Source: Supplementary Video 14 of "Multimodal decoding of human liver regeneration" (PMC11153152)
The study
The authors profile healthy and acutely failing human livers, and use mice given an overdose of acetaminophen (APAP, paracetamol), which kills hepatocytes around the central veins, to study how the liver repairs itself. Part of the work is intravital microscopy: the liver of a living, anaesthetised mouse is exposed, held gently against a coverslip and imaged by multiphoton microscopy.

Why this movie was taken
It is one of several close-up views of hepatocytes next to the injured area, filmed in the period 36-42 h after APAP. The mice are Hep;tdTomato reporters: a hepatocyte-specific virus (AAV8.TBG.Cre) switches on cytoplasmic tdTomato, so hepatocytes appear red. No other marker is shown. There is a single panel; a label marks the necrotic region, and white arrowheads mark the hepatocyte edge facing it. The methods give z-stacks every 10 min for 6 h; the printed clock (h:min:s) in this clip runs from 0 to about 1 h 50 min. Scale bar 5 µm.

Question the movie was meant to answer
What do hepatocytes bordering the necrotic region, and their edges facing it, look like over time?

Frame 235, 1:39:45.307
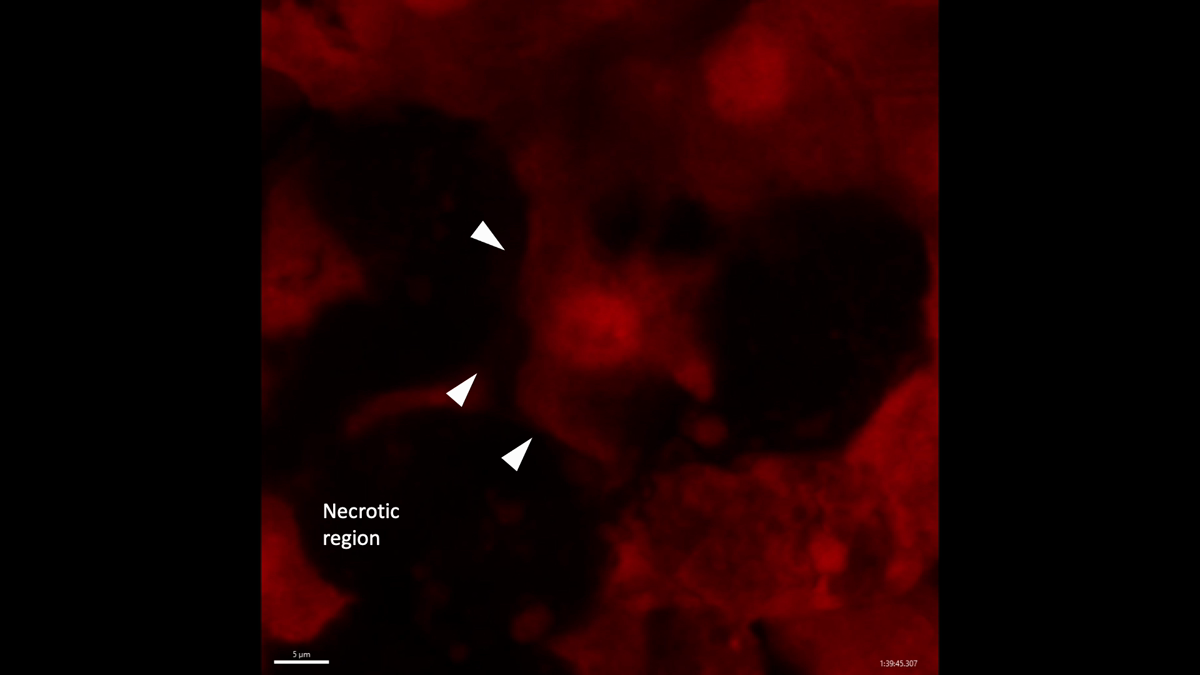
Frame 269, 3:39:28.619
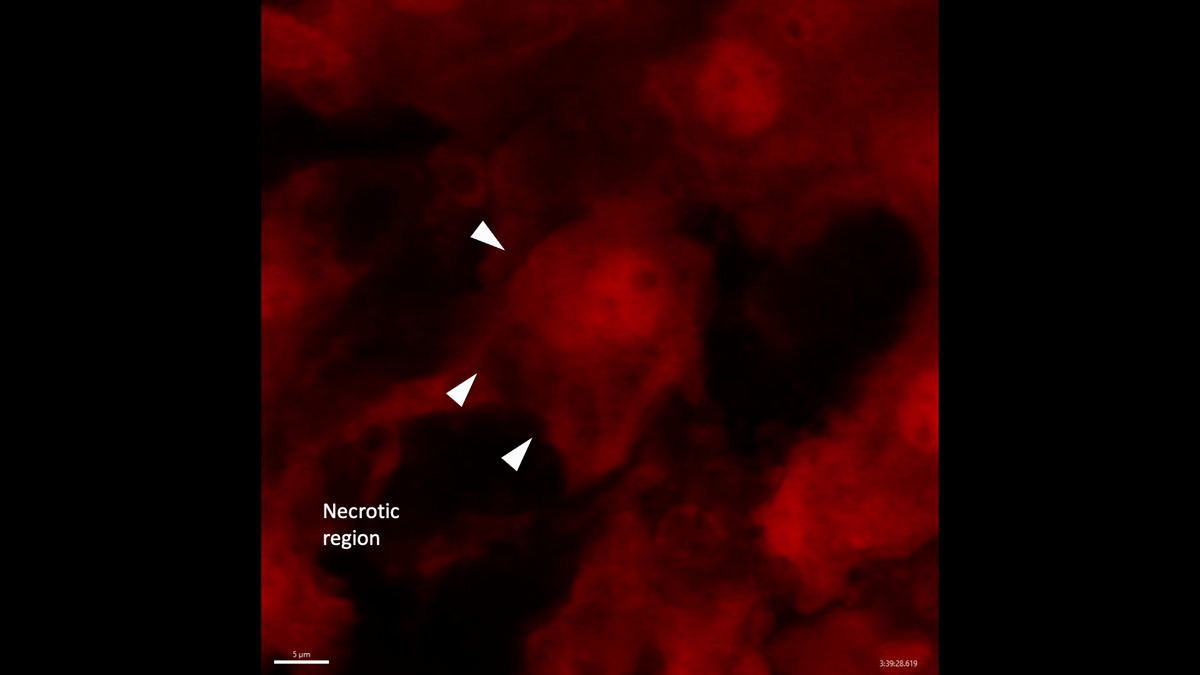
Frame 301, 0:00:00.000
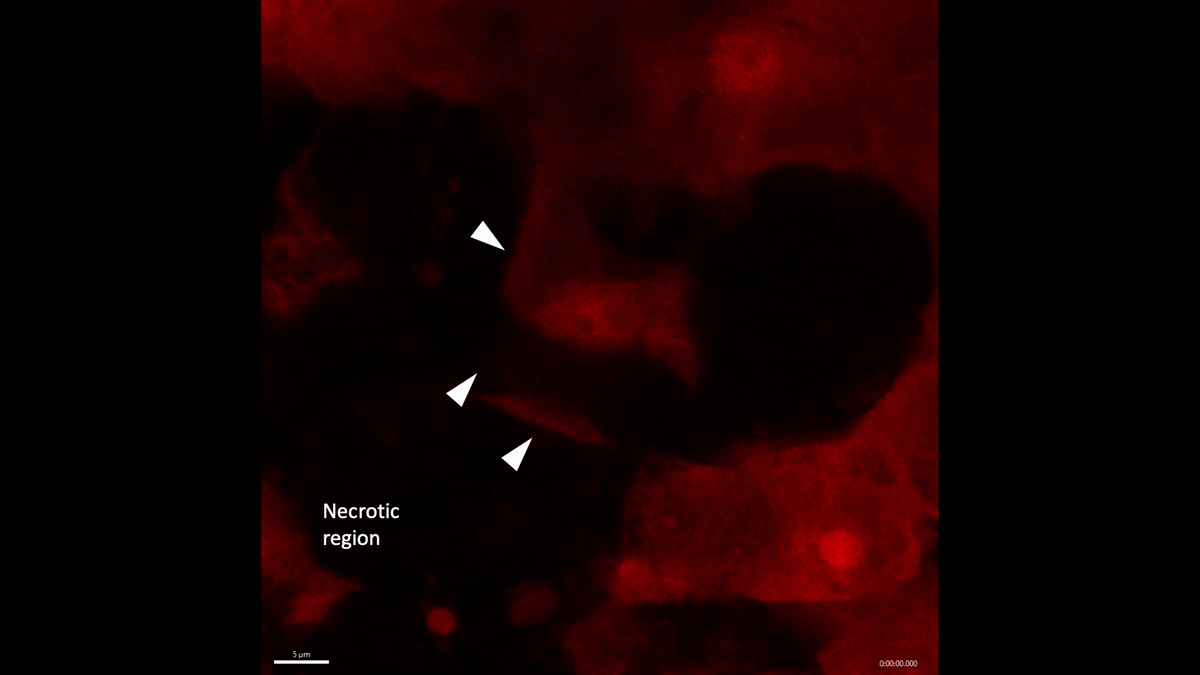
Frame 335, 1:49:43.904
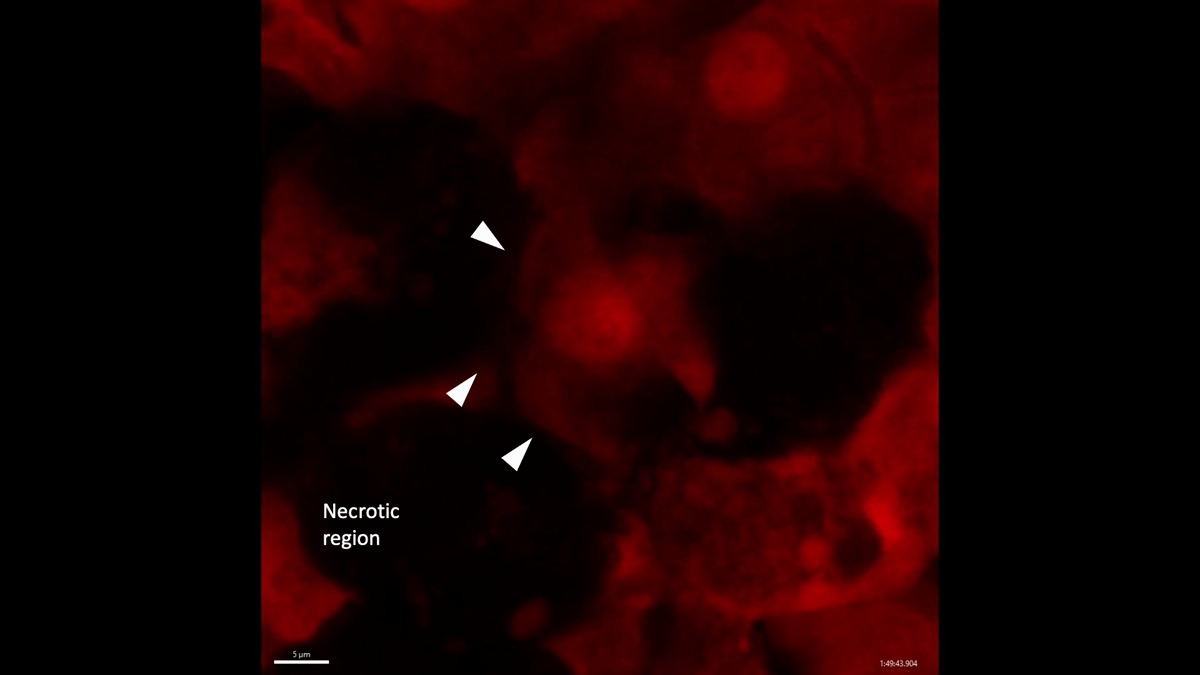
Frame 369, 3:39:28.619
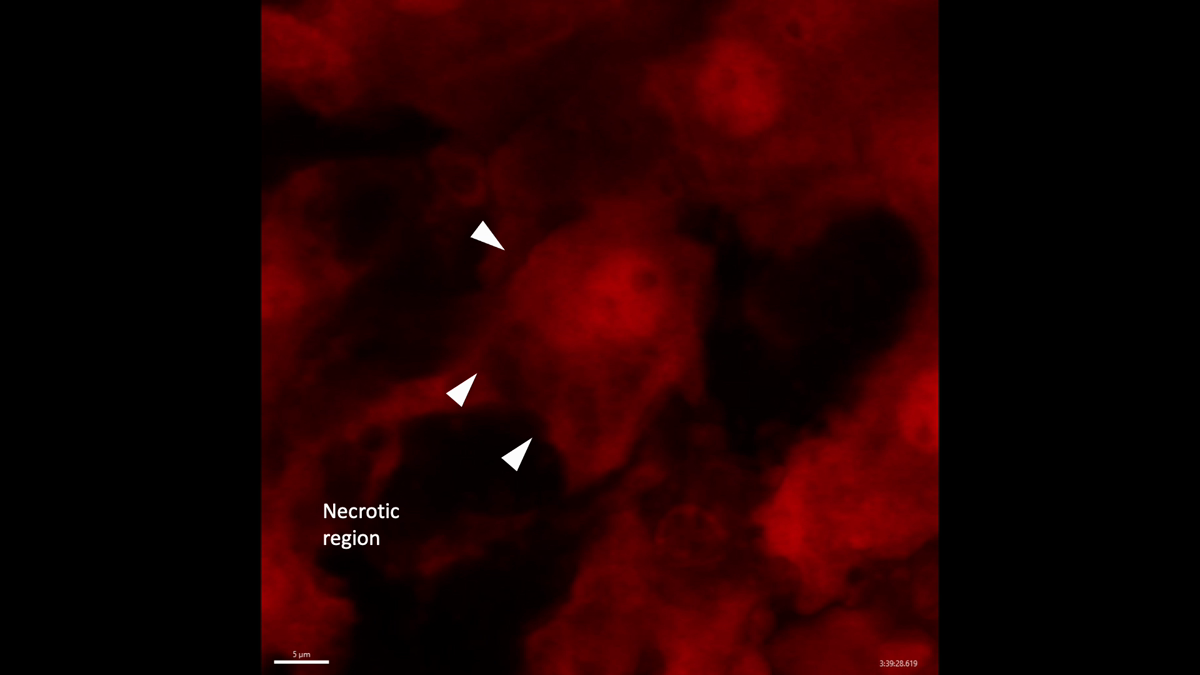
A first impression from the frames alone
A compact bright body sits inside a rounded outline within the hepatocyte: possible engulfed cell remnant. Seen: a uniformly bright body about 4 µm wide, without clear nucleoli, lies inside a faint rounded outline 11-13 µm across by 0:20, with a tdTomato-positive crescent along the far side. The space beside the body then clears, strands tether it, and it becomes smaller and dimmer. Nuclei of nearby hepatocytes are about 7 µm wide with nucleoli. Known: dying cells can condense their nuclei, and hepatocytes can take up apoptotic cells. Inference: this may be a hepatocyte engulfing a neighbour's remnant (efferocytosis or cell-in-cell) rather than a cell condensing its own nucleus. Border hepatocytes would then be clearing corpses as well as closing the gap. The crescent persists when the upper neighbour's nucleus recovers from defocus, so a brief focus shift does not fully explain it.

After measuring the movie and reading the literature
Bright compact body in a damaged liver cell
In one cell beside the dead zone of a drug-injured mouse liver, a small bright body sits next to a spot that darkens, but the film does not show that a live liver cell has swallowed it, and a dying cell's own condensed nucleus fits at least as well.

The tests that would decide between a swallowed remnant and a cell's own condensed nucleus cannot be run: there is no z-stack, membrane label, DNA dye or second colour. What follows concerns one cell in one movie.

That cell contains a compact bright body, 3.4-3.6 µm wide in 9 of 9 time points to 80 min, with no visible nucleolus and about twice as bright as its surroundings. A neighbour's nucleus is roughly 7 µm wide and 1.5-1.8 times brighter than its cytoplasm. A darker pocket lies on its right, with a tdTomato-positive crescent beyond it. These parts of the observation are real.

Three parts are weaker than reported. The outline is not shown to close: before 90 min a rim is present over 36-64% of angles and is weak on the left and below, against 14-26% for a normal nucleus. The crescent does not brighten. The pocket's darkening is largely shared by the cytoplasm above and to the left: right/left intensity stays at 0.71-0.76 to 40 min, then falls to 0.60 at 60 and 0.55 at 110 min. Selective clearing is therefore modest and late. The shrinking after 90 min coincides with a change in depth, when the centre cell's nucleus comes into view, so it is not evidence of digestion. The clip is a 33-point loop shown 18 times.

By inference, a dying cell is the better reading. At 120-150 min a sharp border separates a dull mottled mass from a brighter cell, and later a small rounded mottled body sits against that brighter, nucleated cell. Against this, the body first lies in the brighter half, and the mottled area does not lose signal steadily. Engulfment, an unlabelled leukocyte and optical sectioning remain open.

The whole pattern recurs in 0 of 4 other close-ups. One Video 13 cell has bodies of about 2 µm beside an intact nucleus, but near saturation and possibly aggregates. Videos 10 and 12 have free spheres in the dead zone.

The paper describes these movies only as motile hepatocytes. A referee raised phagocytosis, and the authors tested macrophages as the eaters. The other figures viewed mark no engulfment. Reviews already describe hepatocytes engulfing dead cells, including in paracetamol injury, uptake by isolated hepatocytes is reported, and intravital work credits neutrophils with debris clearance. Only a live view at the wound edge would be new, and this film does not provide it. The original z-stack is the first test.

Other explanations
1. Hepatocyte engulfing a neighbour's remnant, about 15%. For: one-sided rim and a pocket; one Video 13 border cell has bodies of about 2 µm (3.4 µm in one frame where touching bodies may merge) beside an intact nucleus. Against: rim not closed, crescent does not brighten, no entry event, no host nucleus seen in the same cell at that time, 0 of 4 repeats.

2. Change of optical plane or an overall fall in local signal, about 20%. For: all but the lower side dim between 0 and 110 min, right/left is flat until 40 min, focus falls after frame 1, and depth clearly changes from 90 min. Against: right/left drops at 50-70 min while body size and focus are steady. This would explain the pocket, not the body; an ordinary nucleus out of plane is unlikely at a stable 3.5 µm.

3. Unlabelled leukocyte in the pocket, about 12%. For: the pocket is non-red, and neutrophils clear APAP debris (PMC11696981). Against: no second channel; no crawling seen.

4. Reporter aggregate, lysosome or autophagic body, about 8%. For: Video 13 bodies stay bright at frames 53-85. Against: one large body here; untested.

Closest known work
Nearest: PMC5790054 (passages opened), review of hepatocyte efferocytosis; its Fig. 2 title says hepatocytes engulf necrotic and apoptotic cells in hepatitis B and paracetamol injury, and it notes pyknotic nuclei. Same: tissue, injury, process. Differs: fixed histology, no time course; its paracetamol panel legend itself describes necrosis, not engulfment. Left as new: only a live time course in a border hepatocyte, which this movie does not establish.
PMC7247839 (passages opened): review of cell-in-cell structures, including hepatocytes engulfing necrotic cells.
PMC2410258 (opened whole): isolated rat hepatocytes take up apoptotic cells over 60 min via the asialoglycoprotein receptor; in vitro.
PMC11696981 (passages opened): intravital study of APAP debris clearance; differs in phagocyte (neutrophils, complement).
PMC7057271 and PMC6695441 (abstracts only): live T cells enclosed by hepatocytes; phagocytosis by normal tissue cells.
No live film of the claimed event was found in these searches of open titles and abstracts.

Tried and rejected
Loops as repeats: identical images. Closed-rim test with a normal-nucleus control: rim is one-sided before the depth change. Body-anchored four-direction test: weakened the finding; dimming is largely shared until 40 min and the crescent does not brighten. Size and intensity as digestion: rejected, coincides with depth change; tracker fails after 110 min. Fading of the mottled cell: 66 to 51, then a rise, so no progressive loss. Other movies: Video 13 bodies read 226-232 grey levels, near saturation, so their dimming cannot be tested. Lateral drift: up to 12 px (1.1 µm) at the first interval.

